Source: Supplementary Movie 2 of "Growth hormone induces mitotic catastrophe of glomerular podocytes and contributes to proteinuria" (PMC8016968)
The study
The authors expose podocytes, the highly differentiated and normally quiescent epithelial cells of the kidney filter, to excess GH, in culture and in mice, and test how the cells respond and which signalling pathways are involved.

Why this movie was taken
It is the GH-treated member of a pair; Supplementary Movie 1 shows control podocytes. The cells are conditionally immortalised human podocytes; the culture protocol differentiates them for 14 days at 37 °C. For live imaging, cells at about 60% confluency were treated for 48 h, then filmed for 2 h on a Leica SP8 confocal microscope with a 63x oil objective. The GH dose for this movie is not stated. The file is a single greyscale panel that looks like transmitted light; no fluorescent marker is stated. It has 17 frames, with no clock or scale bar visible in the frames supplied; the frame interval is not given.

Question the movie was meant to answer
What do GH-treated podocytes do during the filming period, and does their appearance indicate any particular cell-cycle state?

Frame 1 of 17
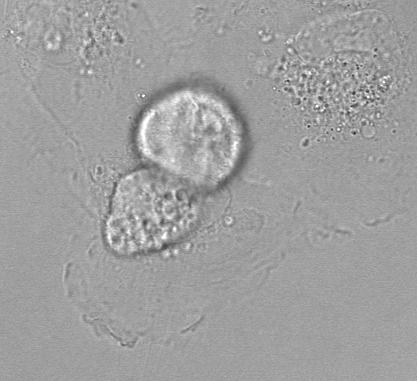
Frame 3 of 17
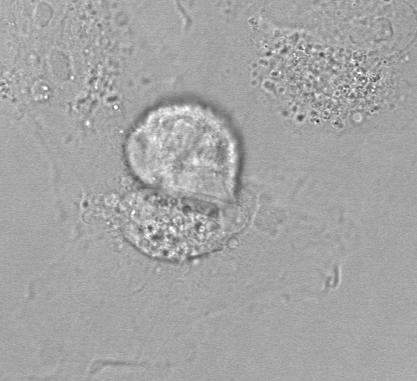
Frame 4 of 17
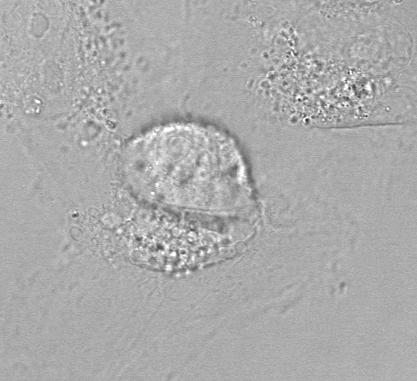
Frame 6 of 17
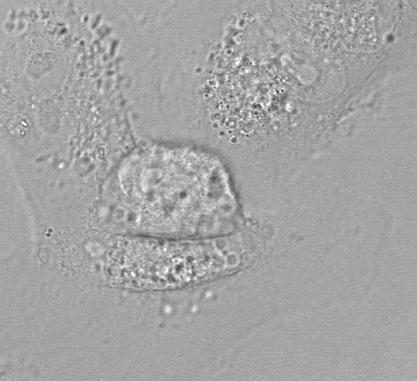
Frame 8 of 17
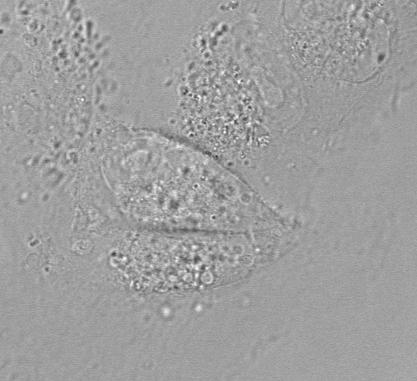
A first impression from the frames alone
A rounded podocyte re-spreads without dividing and shows one large, notched, probably nuclear outline. Seen: a nearly spherical cell flattens, spreads and pushes against its neighbours; no chromosome plate, furrow or midbody can be made out. From about frame 11 a vesicle-free contour surrounds the nucleolus-like ring, and at frames 12-14 it is indented into two unequal lobes. Known: slippage out of mitosis or failed cytokinesis can leave one large, lobed or double nucleus, and mature podocytes normally do not divide. Inference: this cell may have left mitosis undivided before or near the start of filming. Interphase rounding with re-attachment, or a daughter of an earlier division, fits the same frames.

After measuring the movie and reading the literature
A rounded podocyte flattens; its nucleus looks notched
In one movie, one ball-shaped kidney filter cell flattens without visibly dividing and then shows a shallowly notched nucleus, but two flat neighbours have lobed outlines at least as deep, so the notch cannot tell us whether the cell had tried to divide.

Whether this growth-hormone-treated podocyte left mitosis undivided cannot be decided: there is no DNA, chromatin or lamin label, no frame before rounding and no clock. The observation itself holds, for one cell in one of three movies.

At frame 1 the upper cell is a bright-rimmed ball pressed against a vesicle-rich cell. It becomes a dome and, by frames 12-17, a thin sheet among its neighbours. It does not visibly split, though its nucleus cannot be resolved in frames 1-4. From frame 11 a nuclear-looking outline surrounds a large nucleolus-like ring. Two tracing methods find a notch at frames 12-14: 3.4-4.8 px and 4.1-6.7 px, against 0.5-1.4 px on the smooth lower side of the same outline. It moves with the nucleus, so it is real, but it is only about 4-7% of the height. Vesicles hide the other side, so two overlapping nuclei are not excluded.

The notch is a poor sign of mitotic exit. Both flat neighbours with a readable edge (2 of 2) have concavities at least as deep, 6.3 and 12.4 px. Those neighbours are also GH-treated, so this shows lack of specificity in this field, not that lobing is normal. The ring is traceable to about frame 8, so a nucleus existed well before spreading ended.

I favour interphase rounding and re-attachment (45%), which is known in other cells, as is nuclear indentation in early spreading. Rounded cells also appear in the paper's differentiated culture. An earlier completed division (25%) and slippage or failed cytokinesis before filming (22%) remain live.

The source prints this event as Supplementary Fig. 4B, reading the contact between the two cells as a cytokinetic ring that fails, and cites the movie for anaphase accumulation. The movie does not show that: the contact exists at frame 1, persists and straightens through frame 10 (scatter 4.2 to 0.5 px), and the lower cell keeps its outline to frame 17. The contrast margin is small at frames 1 and 6, and a hidden bridge is not excluded. The paper's stained cells with unequal paired nuclei and a 4K flow peak are separate evidence and keep slippage plausible.

Irregular nuclei in podocyte mitotic catastrophe and after slippage elsewhere are published. What is left as new is one faint notch, unexplained. Labelled chromatin and lamin filmed from before rounding, with untreated cells, would settle it.

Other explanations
1. Daughter of a division finished before frame 1, the lower cell being a possible sister (about 25%). For: the cells touch at frame 1 and daughters re-spread. Against: they differ in roundness and vesicle content at frame 1; nuclear size is uncalibrated.
2. Mitotic slippage or failed cytokinesis before filming, the first reader's inference (about 22%). For: the GH flow profile has a peak labelled 4K and Fig. 3A shows unequal touching nuclei; slippage gives deformed single nuclei in other cells (PMC13672370). Against: no mitotic chromosomes seen; notch shallower than in 2 of 2 unrounded neighbours. Neither is decisive. Two overlapping nuclei would fit this rival.
3. The paper's reading, that the contact between the two cells is a cytokinetic ring that fails (about 5%). Against: tracked interface depth is 0.19-0.25 in frames 1-10 versus 0.09-0.17 inside the cell; it straightens (scatter 4.2 to 0.5 px) rather than regressing, and the lower cell keeps its own outline at frames 11-17 by eye. Caveat: margins are small at frames 1 and 6 (0.194 v 0.123; 0.241 v 0.174), and a hidden cytoplasmic bridge is not excluded.
4. Focus or tracing artefact for the notch (about 3%).

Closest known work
Nearest, opened: PMC8016968 (source): same event, printed as failed cytokinesis of a cell pair; fixed GH-treated cells have unequal double or bilobed nuclei. What is left as new is only a faint notch in one unstained nucleus.
PMC10721156 (opened, passages): podocyte mitotic catastrophe with multinucleation and irregular nuclei; other cause, no re-spreading cell in the passages read.
PMC12006314 (opened, passages): review of podocyte cell-cycle re-entry and failed cytokinesis.
PMC13672370 (opened, passages): slippage, not cytokinesis failure, deforms single tetraploid nuclei in RPE-1 and megakaryocytes; labelled DNA and lamin, not podocytes.
PMC6590062 (opened, passages): vimentin rings indent nuclei in early spreading of RPE-1 cells.
PMC10165398 (opened, passages): interphase cells round after partial detachment and can re-spread.
PMC3624791, PMC5706520, PMC11335204: abstracts only.

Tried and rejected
Unconstrained interface search jumped between lines; replaced by a tracked window with an inside-cell comparison. First automatic neighbour traces mostly failed; replaced by hand-seeded traces with a smooth-edge null. Nuclear area, ploidy and timing: outline cannot be closed, no scale or clock. Control nuclei: resolution too low. Literature searches for podocyte slippage or time-lapse division found no closer movie.

